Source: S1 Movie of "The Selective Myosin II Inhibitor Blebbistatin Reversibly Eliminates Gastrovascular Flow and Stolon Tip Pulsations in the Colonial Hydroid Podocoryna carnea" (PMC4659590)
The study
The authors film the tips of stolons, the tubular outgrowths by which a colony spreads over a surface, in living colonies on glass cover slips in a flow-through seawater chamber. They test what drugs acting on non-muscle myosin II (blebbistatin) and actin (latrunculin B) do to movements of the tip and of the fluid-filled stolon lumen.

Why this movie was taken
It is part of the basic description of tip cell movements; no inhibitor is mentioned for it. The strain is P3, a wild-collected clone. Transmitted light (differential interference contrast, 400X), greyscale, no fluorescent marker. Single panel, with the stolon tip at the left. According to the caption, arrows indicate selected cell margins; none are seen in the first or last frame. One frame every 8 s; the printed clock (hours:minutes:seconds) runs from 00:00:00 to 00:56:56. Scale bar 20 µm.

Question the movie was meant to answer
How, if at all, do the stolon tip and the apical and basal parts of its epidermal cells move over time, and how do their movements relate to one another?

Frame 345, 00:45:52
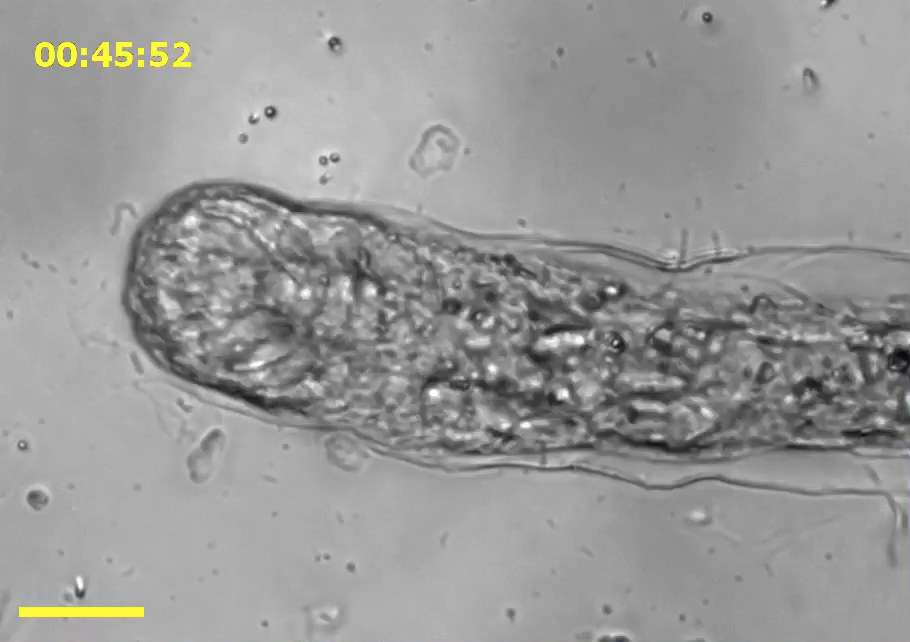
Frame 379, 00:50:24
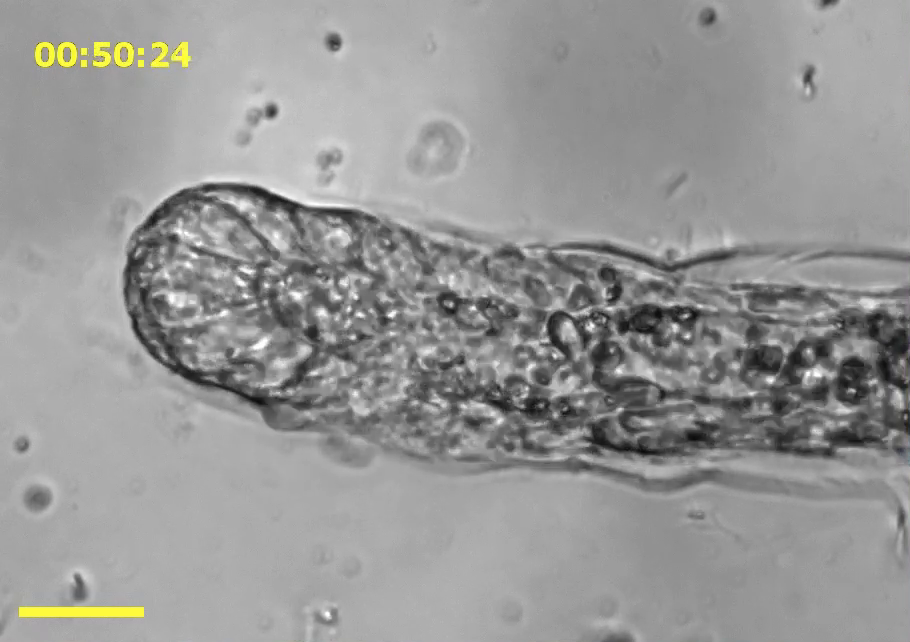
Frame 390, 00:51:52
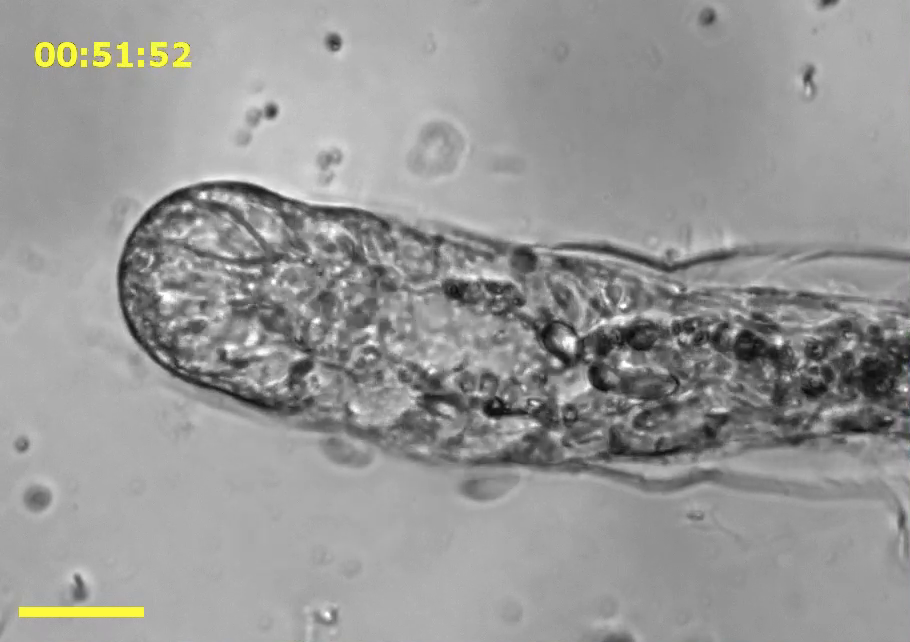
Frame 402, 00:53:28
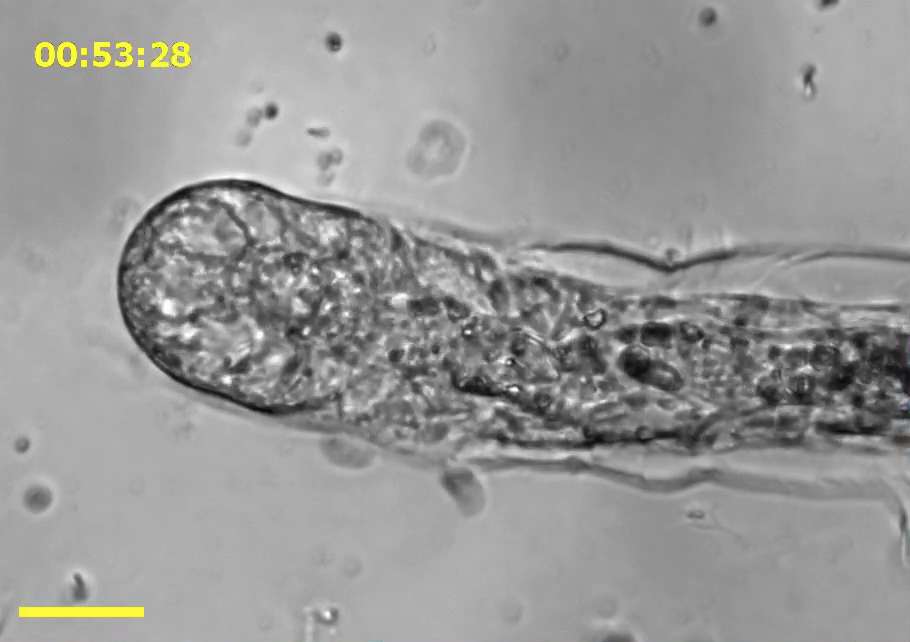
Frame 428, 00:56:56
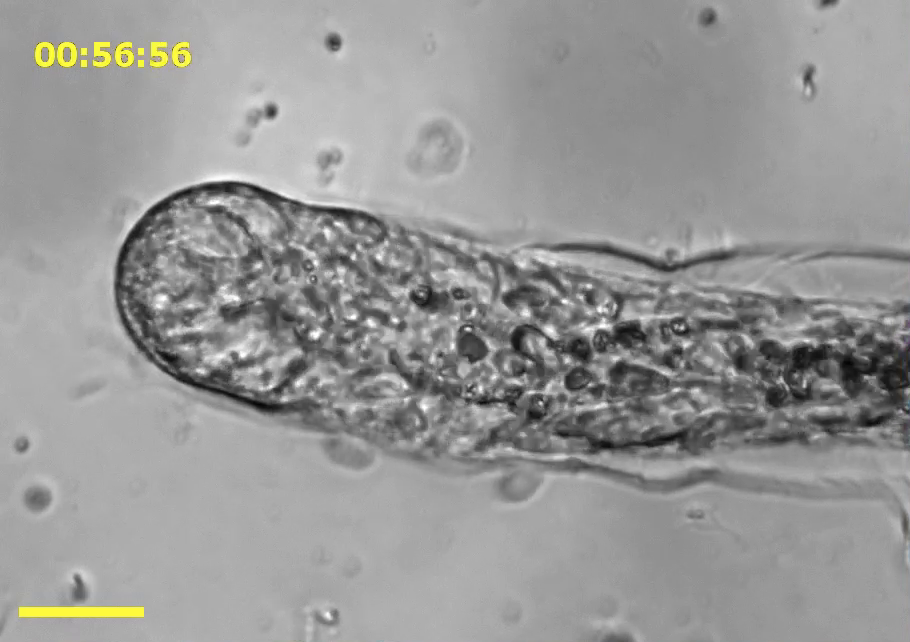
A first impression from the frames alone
The lumen pinches to a neck that separates a clear front pocket from a packed rear. Seen: at 00:51:52-00:52:00 a wide pale pocket ends abruptly at the ring-like cell, where the wall juts in toward the opposite row, while the tissue behind is narrow and crowded with bodies. A similar boundary, with a clear pocket in front and packed bodies behind, is present at frames 208, 245, 281 and 354. Inference: a local constriction, perhaps active, may act as a valve that holds fluid near the dome and lets the tip compartment cycle partly on its own. A passive bulge of the ring-like cell could give the same look.

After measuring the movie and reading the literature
A narrow stretch, not a proven valve
Near the growing tip of one hydroid stolon a bulging cell marks the back of a clear fluid pocket, but the passage beside it stays open in the image while the pocket fills, so the movie does not show a closing valve.

What could not be tested comes first. Flow was not tracked, the movie is a single plane every 8 s, and of two bodies seen to reach the gap none was followed through it. A brief or out-of-plane closure is therefore not excluded.

The first reader saw a clear pocket behind the stolon tip ending at a ring-like gastrodermal cell and suggested a neck that works as a valve. The picture is real: in frames 385-393 the pocket is pale, the ring cell bulges from the upper row, and bodies crowd the lumen behind. Of the four earlier frames named, 281 and 354 match, 245 is intermediate, and 208 is a wide channel. No refocus or repeated frame falls in the window.

The passage is open in this plane. Between ring cell and opposite row the gap is 9.7-11.5 µm in six of six usable readings from 376 to 393, with an error near 2 µm. Against this, by eye the gap looks smaller and falls by about 2 µm to frame 394. Wall motion at the neck follows the front pocket (r 0.89, chance 0.57), rather than opposing it.

In frames 381-387 the front widened 3.5 µm while the lumen just behind narrowed 1.85 µm and farther back 2.1 µm, the neck hardly changing. The simplest inference is that fluid was pushed forward past the ring cell. The tip had retracted just before and re-extended during this step, so dome tissue may share in it. This is not the rule: sustained opposite movement was found in two of nine threshold clusters, against sixteen front-filling peaks. The pocket then held about 30 s and emptied.

Front and rear moved together early (r 0.87). From 215 to 415 the correlation is 0.59, just above chance (0.52), and from 290 it is at chance (0.52 against 0.53), while front and neck stayed together. A soft resistance at the narrow stretch, or sequential closure by axial muscle, would do this; the cause is untested.

In none of the three other movies did I see a ring-cell neck. The source paper mentions no neck; Fig 4, made from this movie, plots tip and epidermal cell movement only, and lumen kymographs are single transverse lines from other stolons. Earlier work on this species describes closing of young stolon lumens with axial flushing and proposes axial muscle; proposed valves are at polyp bases. The finding is best read as an ordinary lumen cycle next to a bulging cell, with a possible late loss of step in one stolon.

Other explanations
(1) Active local constriction or valve: predicts a neck that narrows while the pocket is held. Against: gap 11.0 to 10.5 µm at 387-390, within error; neck walls move with the front; widths shift from rear to front at 381-387. For: the pocket stays open about 30 s, by-eye narrowing to 394, and late front-rear correlation at chance. The decisive tests (optical sections, tracer, F-actin/myosin label) cannot be run here. 0.08. (2) Passive partial obstruction by ring cell and lodged bodies, adding resistance and delay: compatible with all measurements, overlaps the main reading. 0.15 as the main cause. (3) Focus or projection artefact: refocus frames lie outside 379-403; ring-cell template score is 0.8 or more in every frame there, but tissue above or below the plane is unseen. 0.05. (4) Pocket widening is only tissue displaced by the retracting dome: tip velocity v front-minus-rear widening best r 0.40 at lag -2, also -0.38 at lag 5, no shuffled control run; cannot be separated from fluid transfer in one plane. 0.07.

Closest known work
Nearest: PMC3743812 (opened), same species; lumen radius cycles, youngest peripheral stolons may close completely, fluid is seen moving axially as the lumen closes, axial gastrodermal muscle proposed to close it, retraction maximal when the lumen is empty, no specialised valves at polyp-stolon junctions. Same: lumen closure with axial flow. Left as new: only that, in one stolon, the pocket behind the tip is late in the movie no longer in step with the lumen behind it. PMC4582120 (opened by keyword): valve-like structures proposed at polyp-stolon junctions, worked by mitochondrion-rich cells; different place. PMC4567339 (opened by keyword): polyps can shut off delivery by circular muscle at the polyp base; most stolon tips collapse in blebbistatin while inner lumens stay open; no local neck. PMC4659590: source, above.

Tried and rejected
Frame-difference activity around the ring cell, to tell flowing from still lumen: gap 23.7, 13.2, 20.0 against pocket 16.2, 15.2, 17.8, but 'wall' boxes gave 15-19, so it does not separate flow from tissue motion. Row tracing by dynamic programming jumps between rows; its rear lead of 3 frames (r 0.71) was not reproduced by wall-motion correlation (lag 0), so no propagation delay is claimed. Front v far rear never exceeded chance. Tip velocity against width: weak, no chance level. Gap readings at 397/401 and 352/356 rejected. Event list uses an arbitrary threshold and only 381-387 was measured in detail. The event at 416-419 follows the refocus at 410-414 closely and is less safe.

